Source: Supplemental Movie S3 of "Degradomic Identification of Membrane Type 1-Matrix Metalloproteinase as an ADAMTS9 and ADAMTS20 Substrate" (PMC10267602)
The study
The authors use human retinal pigment epithelial RPE-1 cells and a CRISPR-edited clone, D12, that lacks the secreted protease ADAMTS9 (RPE-1 cells also lack the related ADAMTS20). They compare how the cells contact the substratum and search for proteins the protease cuts.

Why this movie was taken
It shows live D12 cells treated with control siRNA, on a glass-bottom dish, 24 h after seeding. It is the control for a companion movie of D12 cells given siRNA against MMP14 (the membrane protease MT1-MMP). The method is label-free interference reflection microscopy (IRM, 488 nm light, confocal): dark areas are membrane very close to the glass, grey areas are close contacts, bright areas are further away. The supplement says IRM is combined with DIC, but the single greyscale panel looks like IRM alone. The printed clock runs from 0 to about 1 h 22 min, with frames apparently about 2 min apart; the paper states 2 h at 1 min intervals. Scale bar 25 µm.

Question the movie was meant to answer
What contacts do these cells make with the glass, where under each cell are they, and how do contacts and cell edges change over time?

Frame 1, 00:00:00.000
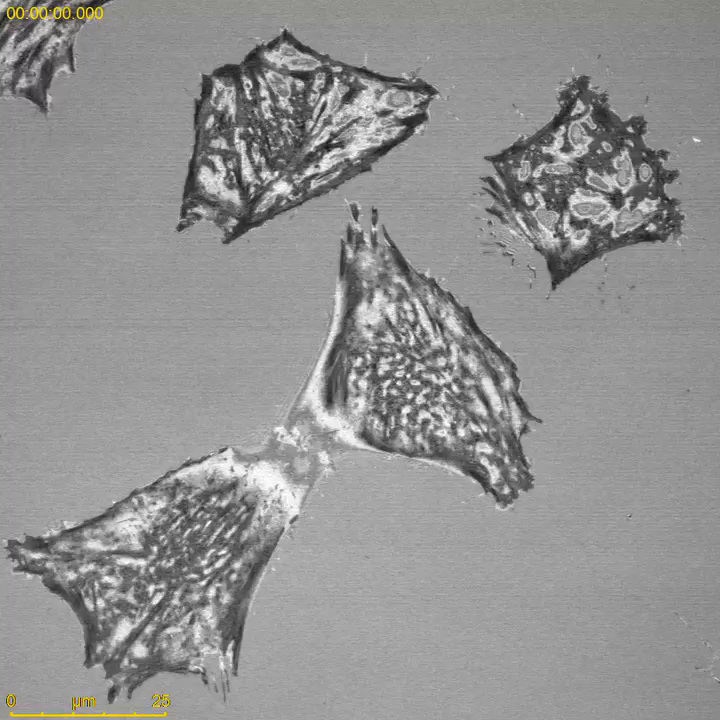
These RPE-1 epithelial cells hold the glass through integrins, which bind deposited matrix such as fibronectin outside and couple through talin and vinculin to contractile actin inside. Adhesions normally assemble under advancing edges, mature under actomyosin pull and come apart where the cell withdraws, while secreted and membrane proteases can trim the matrix and surface proteins involved. D12 cells lack ADAMTS9, and here MMP14 is intact, so this movie sets the baseline for asking whether MMP14 shapes their contacts.

A day after seeding, the cells are well spread and under tension: their edges bow inward between anchored corners, where dark, tightly apposed membrane concentrates. Dark streaks near the margins are probably focal adhesions in line with stress fibres. Beneath the cell bodies, close contact is broken into a mesh around small raised patches. The most compact cell instead presses broad sheets of membrane to the glass around lifted islands, whose bright rims and grey centres suggest arching high enough for a further interference order. Fragments and thin strands beside one of its edges suggest earlier retraction. Two central cells share a bridge lifted off the glass, either a cell-cell contact or late daughters still joined; one frame cannot decide.

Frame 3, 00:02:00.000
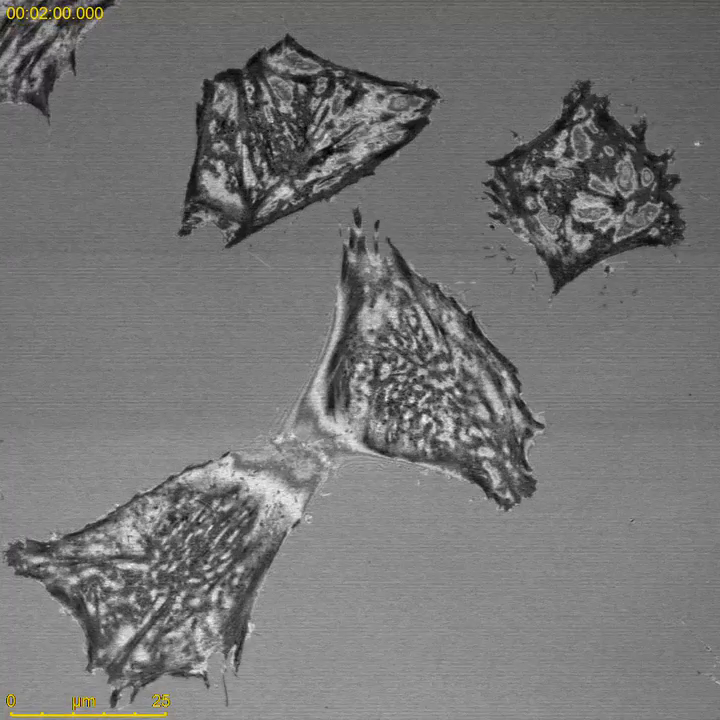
Within two minutes the cells remodel parts of their contacts without moving their anchored corners; since the whole image is dimmer, I rely on changes of pattern rather than overall darkness. The compact cell changes most. Along the edge with the stranded fragments, it now presses membrane down between and behind its finger-like adhesions, and several fragments have gone. This edge is therefore not simply retracting, as the earlier fragments suggested. Probably actin-driven spreading uses surviving adhesions as footholds, perhaps taking in some remnants. Beneath the same cell, several lifted islands shrink or change outline, so the membrane between its tight contacts is mobile.

The upper of the two bridged cells keeps its narrow anchoring fingers, but not equally: the tip of the middle finger shortens by about 1.3 µm while its neighbour's tip stays put. One adhesion is probably yielding to actomyosin pull while the next still holds. Its partner has lost a raised flap between two anchored points on its far edge, leaving a thin strand, probably a retraction fibre. Their bridge is reshaped but remains lifted and unbroken.

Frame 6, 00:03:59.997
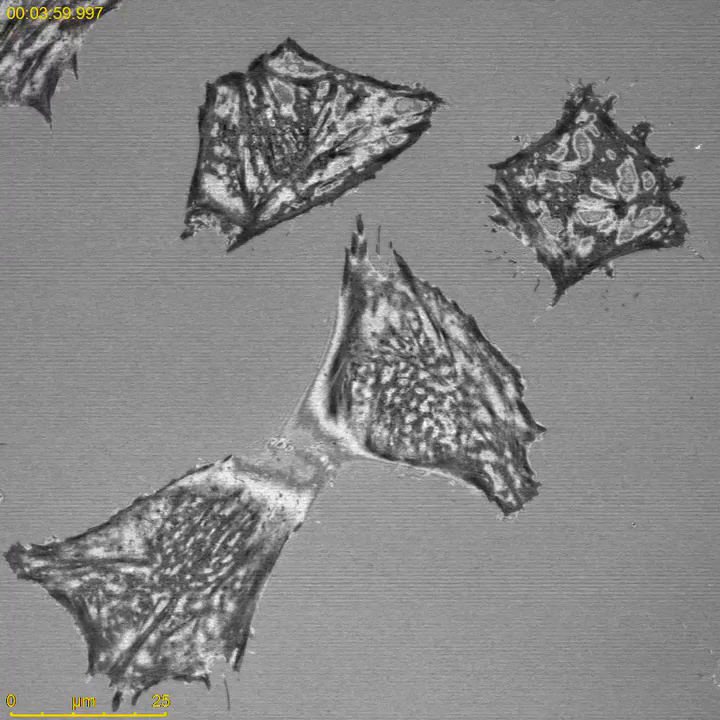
The cells now show adhesion loss at individual sites while most of their anchors hold. At the free end of the upper bridged cell, the middle finger thins to a streak and loses its dark link to the cell body, while the membrane between the fingers pulls back into a deeper bow. A short pale stretch still trails from the streak's base, so membrane lifted out of close contact may yet join it to the cell. The finger beside it still holds, so neighbouring adhesions under similar tension need not release together. Actomyosin pull probably withdrew the edge faster than the contact could disassemble; whether the streak is a tethered finger or an abandoned remnant cannot be told from this frame.

The compact cell's spreading along its stranded edge does not clearly continue. Fine projections now fringe its top corner and its lower corner tapers into a narrow tail; these could be new filopodia or fibres left as the corners narrow. Beneath it, lifted islands become more distinct as close contact consolidates around them. The bridge persists, but its loose margins are smoother, so that membrane is still remodelling.

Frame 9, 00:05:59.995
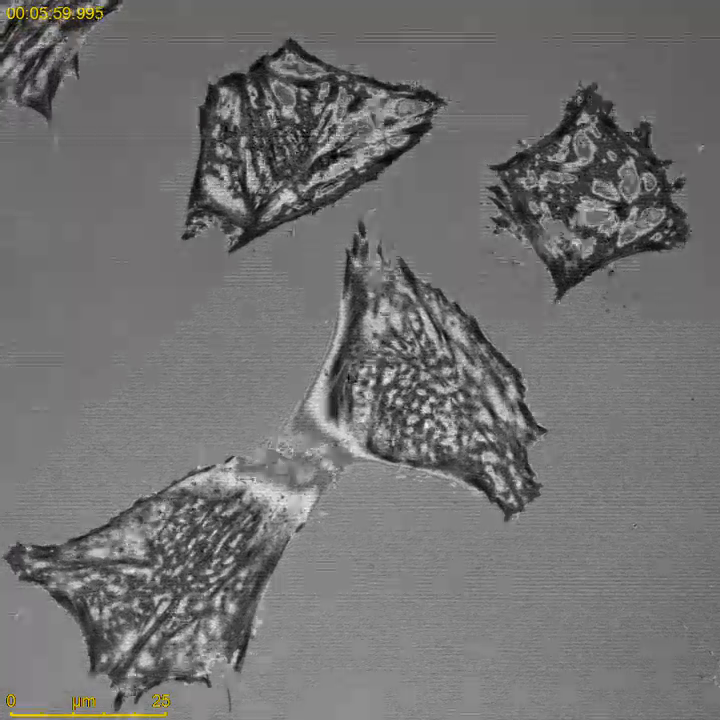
The cells hold their overall spread shape, and the clearest change is again at the free end of the upper bridged cell. The finger beside the streak draws its tip back by just under a micrometre. The distal 2-3 µm of the middle streak is no longer visible, while its base shows as a short dark finger that seems joined to the cell margin by pale membrane. The outer part of this adhesion has probably let go or lifted while the inner part stayed connected to the cell; the cell re-extending onto the streak is also possible. Either would fit a tug between actomyosin pull and lingering integrin attachment.

The compact cell's lower tail looks shorter and blunter, favouring slight withdrawal over growth there. Its main corner anchors persist. This frame is heavily compressed, so the fading of fragments and fine projections, and the blurring of the bridge and some lifted islands, cannot be taken as biological loss.

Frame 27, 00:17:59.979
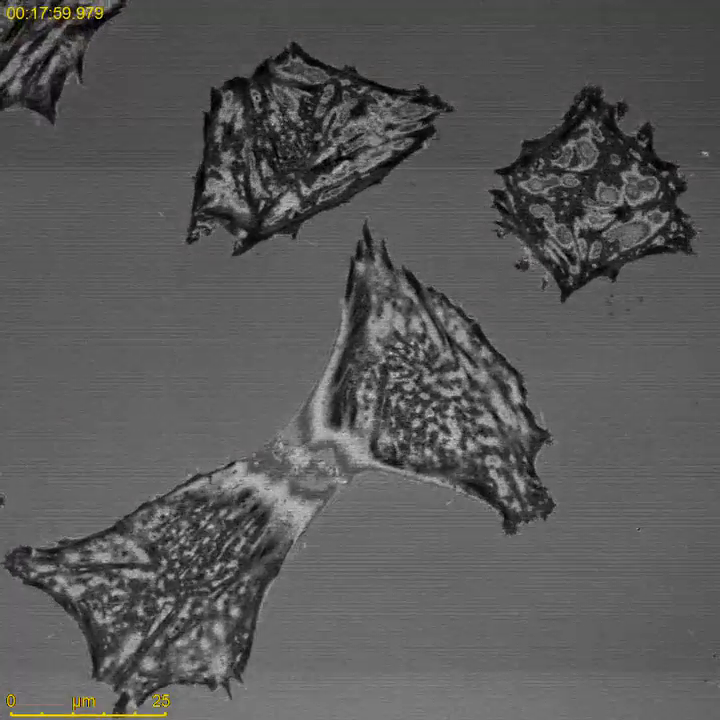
The cells mix slow local spreading with near-stationary anchoring. The upper bridged cell gradually extends its corner farthest from the bridge by roughly 2-2.5 µm beyond the small shift shared by its neighbours. Dark, close membrane reaches forward in a broad front while the margin beside it bows inward to a fixed point. Probably actin assembly pushes this corner out and new integrin contacts hold it, while actomyosin tension keeps the adjoining edge curved.

At its free end, the middle finger is again a distinct dark process continuous with the body, so this attachment has been kept or re-formed rather than abandoned.

The compact cell renews contacts faster. It fills in membrane behind its left-edge adhesions and forms small points along its formerly smooth lower edge, while its raised islands merge, vanish and reappear elsewhere, with corners largely kept. The islands are therefore transient gaps in adhesion. The bridge changes its folds but stays lifted and unbroken.

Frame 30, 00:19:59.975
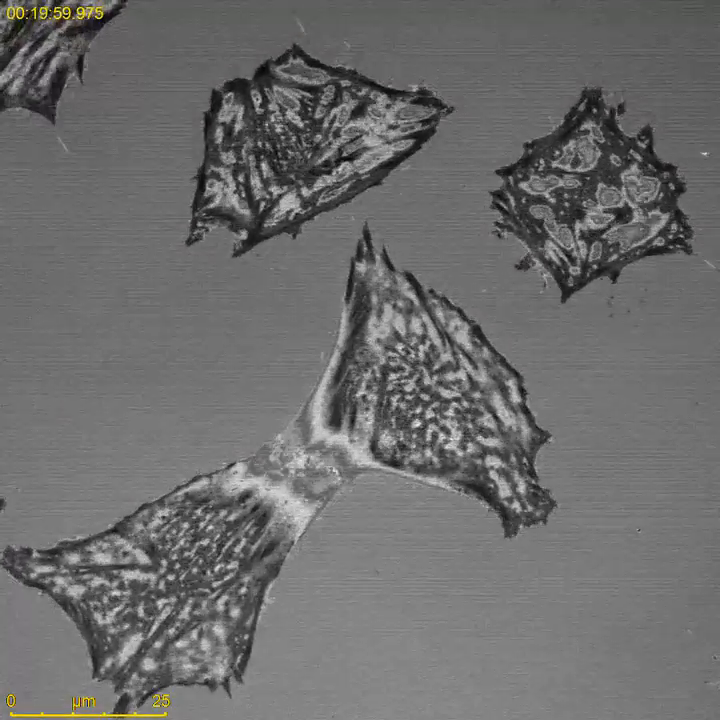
The cells keep their anchors but continue to reshape the membrane between them. This frame is brighter overall, so I rely on pattern, not grey level. The compact cell shows the clearest change. On the side facing away from its left-edge adhesions, the partition inside a two-part lifted island breaks up, and a pale neck begins to link that island to the larger one below it. Close contact between neighbouring gaps can therefore be lost within two minutes while the corners around them stay put. Local release of integrin contacts or a change in cortical tension could do this.

The elongated cell instead keeps a lifted, grey-centred island just behind its pointed corner, where one has been since the first frame. Only its rim and outline change slightly, and the tip and the dark contacts beside it hold. A membrane arch can thus persist for many minutes behind a stable anchor.

The upper bridged cell's spreading corner barely advances, by about 0.3 µm, so its earlier gain is held rather than clearly extended. Its central mesh changes only in detail. The bridge refolds but remains lifted and intact.

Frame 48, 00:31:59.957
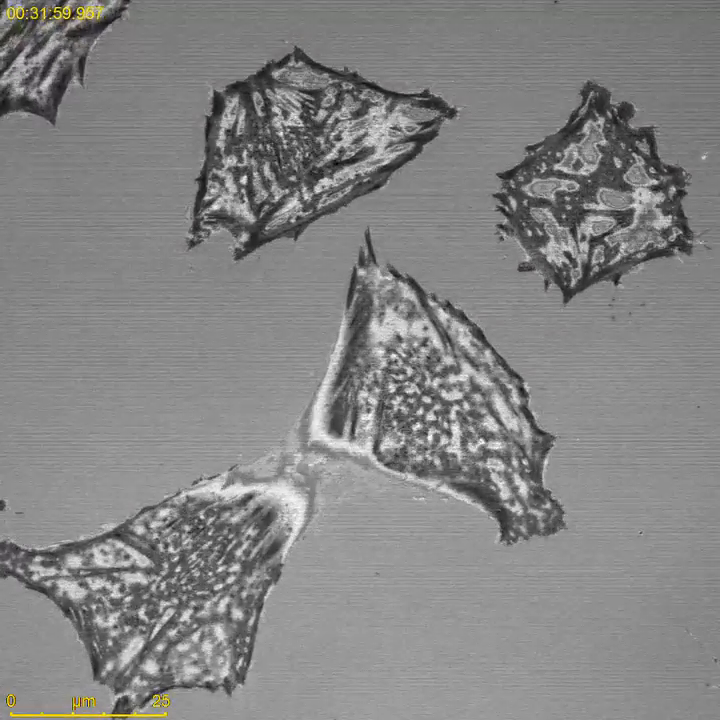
The bridged cells now appear to pull away from each other. The upper cell's spreading corner resumes its advance, gaining about 1.5-2 µm beyond the shared drift, and its partner's opposite corner extends too. At the upper cell's free end, the margin between the fingers withdraws a couple of micrometres, leaving narrow spikes. Probably actin assembly and new integrin adhesions favour the corner facing away from the bridge, while actomyosin strips weaker contacts elsewhere.

The bridge changes steadily over these 12 minutes. Its broad mottled sheet gives way to thinner grey strands, and the partner's margin beside it rounds into a sharp lifted rim, as expected under stretch. Yet a faint veil spreads into the angle below the upper cell, so lifted membrane may be fanning out as well as thinning. The cells remain connected, and separating daughters or a strained cell-cell contact both still fit.

The compact cell presses down a rounded lobe beside its top corner, partly filling the notched edge, while its islands merge into larger gaps.

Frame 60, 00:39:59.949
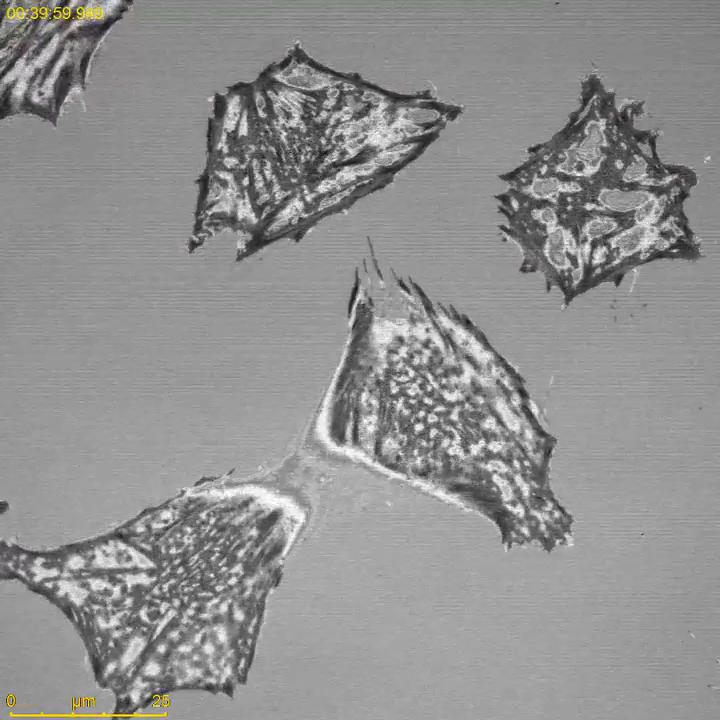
The upper bridged cell abruptly releases much of its free end. For about six minutes its margin mostly holds while pale, wrinkled membrane gathers just behind it, suggesting that close contact is loosening. Between about 38 and 40 min the margin then withdraws by roughly 6-7 µm, leaving slender streaks on the glass and faint grey membrane or strands in the vacated area. The long finger now appears cut off from the body, so its persistent attachment has finally failed, while fingers flanking the gap still hold. Slow weakening followed by a sudden shift of load onto remaining integrin adhesions is probable, with actomyosin pulling the rear in. The opposite corner gains another 1-2 µm over these eight minutes, about its earlier pace, so the cell now has a steadily spreading front and this end is behaving as the rear.

The bridge loses its coarse strands to a smoother lifted veil, and the upper cell's corner beside it rounds; the cells remain connected. The compact cell's new lobe becomes narrow and ragged, so that spreading was not stabilised, while its broad right-side gap breaks into smaller islands as close contact re-forms between them.

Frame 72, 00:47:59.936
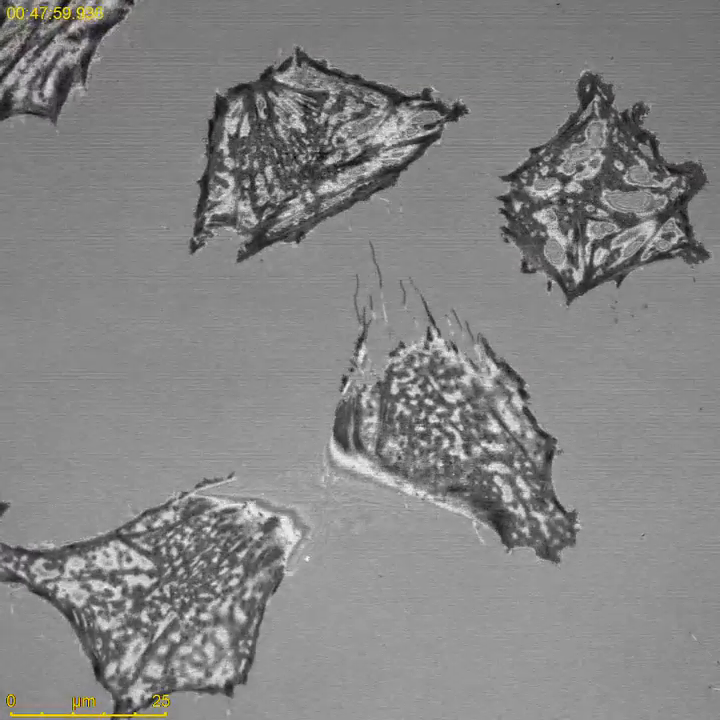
The upper bridged cell finishes collapsing its rear, first fast and then site by site. Its central margin withdraws about another 5 µm by 42 min, then largely holds, with small dark contacts forming near a surviving finger. The bridge-side flank keeps pulling in, and flanking fingers that had resisted thin into strands on the glass, probably retraction fibres. Load probably passes to each remaining integrin adhesion until actomyosin pull overcomes it. The opposite corner gains only 1-2 µm, so rear release outpaces frontal spreading.

The bridge loses its defined strands by about 44 min, leaving a faint, speckled veil, and the upper cell's nearby corner draws back. The link may have parted, or membrane may have risen beyond IRM's useful range. The partner's facing rim narrows and gains dark points, suggesting it is settling onto the glass as tension falls.

The compact cell pushes rounded, tightly apposed lobes from its top and two right-hand corners by up to 2 µm, so its anchored corners can also act as sites of spreading.

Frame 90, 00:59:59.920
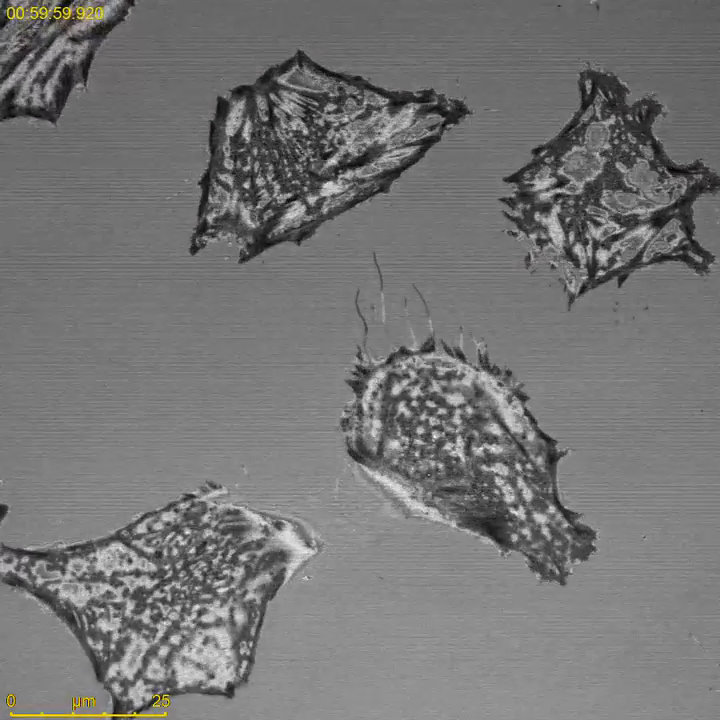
The upper bridged cell moves from rear collapse to steadier migration, advancing its front while rebuilding a compact rear. The front corner gains about 3 µm beyond the shared drift, mostly after 52 min, as tightly apposed membrane extends into a blunt lobe. The rear rounds into an arc of short dark contacts, probably small integrin adhesions, backed by a raised band; its ragged flank closes up, and remaining tethers thin or vanish. Release may have freed membrane and actin for the front, though this is inferred.

The bridge veil fades almost completely without visible recoil, so separation is likely but unproven. The partner's facing corner extends into a point by roughly 2 µm but keeps a raised rim, so my earlier reading that it was settling as tension fell is only weakly supported. Under its far side the close-contact mesh opens, and separate raised spots join into one patch about twice as large.

The compact cell extends its upper right-hand lobe by at least 2 µm, until it leaves the view, while from about 54 min its lower-left margin loosens and leaves dark fragments on the glass. Adhesions that once supported spreading there are now being abandoned.

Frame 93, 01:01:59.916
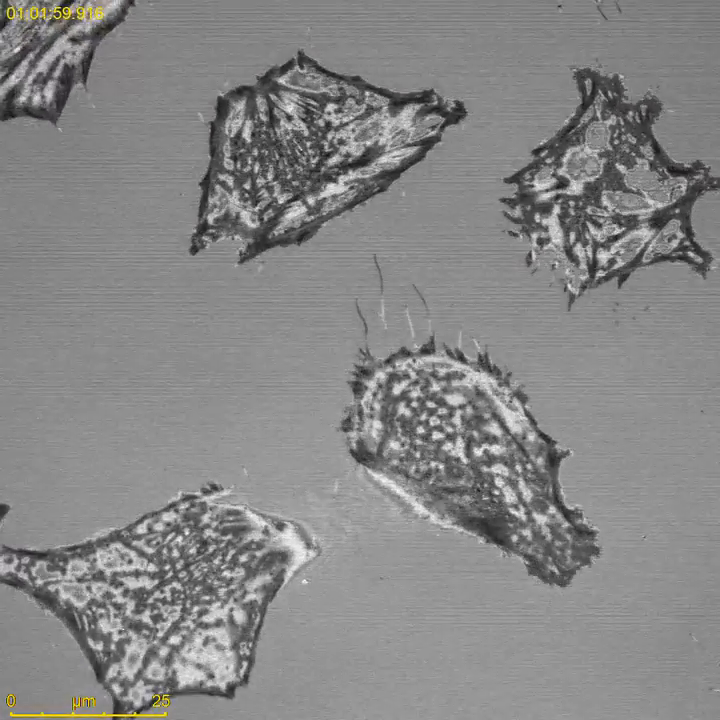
The upper bridged cell consolidates its new front rather than making another long advance. Tightly apposed membrane fills the notch between its two leading lobes within two minutes, turning a forked tip into one broad, ragged lobe, while its outermost edge gains only about 0.3-0.7 µm. Probably actin-driven protrusion spreads sideways between recently formed integrin adhesions, widening the foothold before further advance.

At the rear, the arc of short contacts and its raised inner band persist with little net retraction. The outer part of one trailing strand disappears, consistent with further detachment of a retraction fibre. Faint mottling remains between the formerly bridged cells, so complete separation is still unproven.

The compact cell broadens its top corner sideways by about 1-2 µm. Its right-hand upper lobe stays extended but runs out of view, so whether it is still growing cannot be judged. Its lower-left fragments persist without another clear withdrawal.

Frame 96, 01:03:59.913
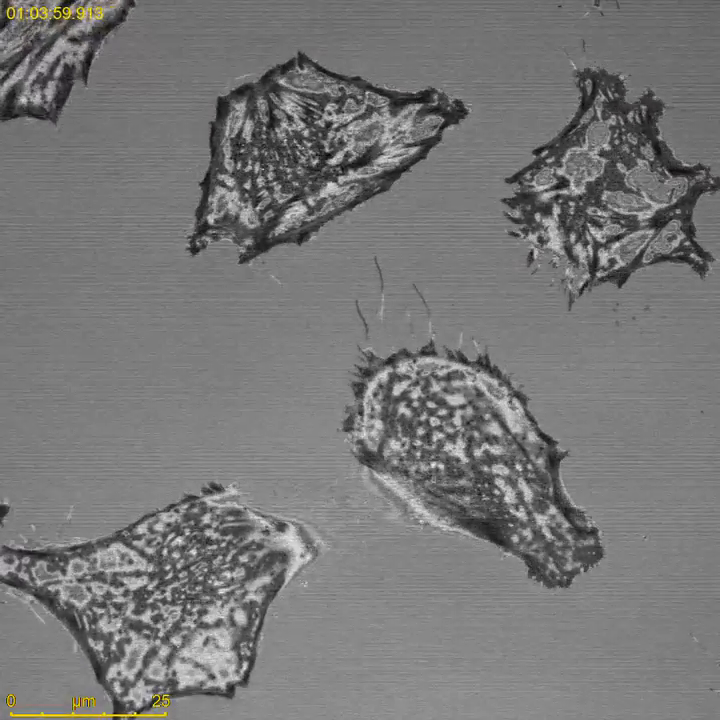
The upper bridged cell settles into its migrating shape, with rear clean-up clearer than frontal gain. Its front fills in close contact and squares off, but gains only a fraction of a micrometre beyond shared drift, so it is still mainly consolidating its foothold. At the rear, the small edge contacts hold while one pale tether almost disappears and the outermost dark strand loses its visible link to the nearby finger. The outer ends stay on the glass. The pale shafts of these retraction fibres have already come and gone from view, so they may be lifting beyond IRM's useful range rather than parting.

Behind this edge, the raised band gains small grey-centred pockets, suggesting that the membrane arches higher just inside the adhesions. The former bridge-side flank shows a wider fringe outside its raised rim, and the partner's facing corner has a similar one. Both look like thin lifted margins, but there is no renewed link.

The compact cell reshapes its islands between mostly fixed corners. Fine strands newly visible near several cells may simply be better resolved in this sharper frame.

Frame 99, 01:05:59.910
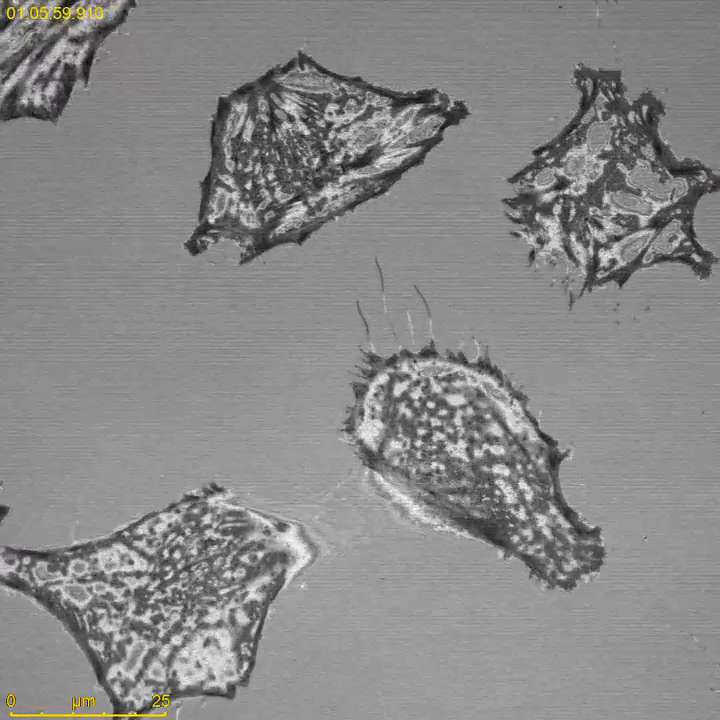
The upper bridged cell keeps its rear contacts while raising membrane behind them, and it is still tethered at the rear. Pale strands join the streaks on the glass to the rear margin, including the outermost one, so these retraction fibres are intact along stretches where IRM shows them poorly. A faint thread also runs from its bridge-side corner part of the way toward the former partner. It may be the last drawn-out remnant of the bridge or a retraction fibre on the glass, and no join to the partner can be seen.

Just inside the trailing corner nearest the partner, a larger and distinctly brighter raised patch forms while the edge contacts hold, perhaps an early loosening like the one that preceded the rear collapse. The front gains only about half a micrometre, and pale gaps break up its tightly apposed sheet, so the new foothold is being remodelled from a continuous sheet toward a mesh. The compact cell reshapes its islands between stable corners.

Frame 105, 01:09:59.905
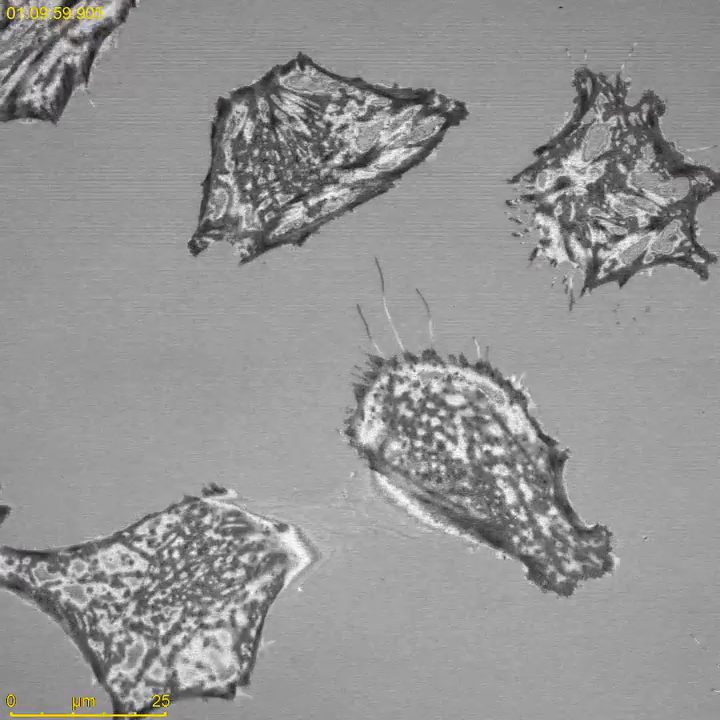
The upper bridged cell now resumes its advance from the foothold it had been consolidating, while its rear holds. Its front gains roughly 1.5-2 µm over four minutes, spread across both intervals, and widens into a flared, tightly apposed lobe with less broken contact near its leading edge. Actin assembly and new integrin adhesions probably drive this. The raised patch at its trailing corner persists without collapse, so the early loosening I suggested has not yet led to release. One short pale tether vanishes, but the longest strand again joins the rear margin visibly.

The compact cell continues to abandon its lower-left edge: the margin withdraws by about 1-3 µm, leaving more dark contacts isolated on the glass. Its flat top corner breaks into narrower points as the lifted islands reshape.

The thread toward the former partner is no longer visible, so it did not mark a lasting link; only faint mottled material remains between the two cells.

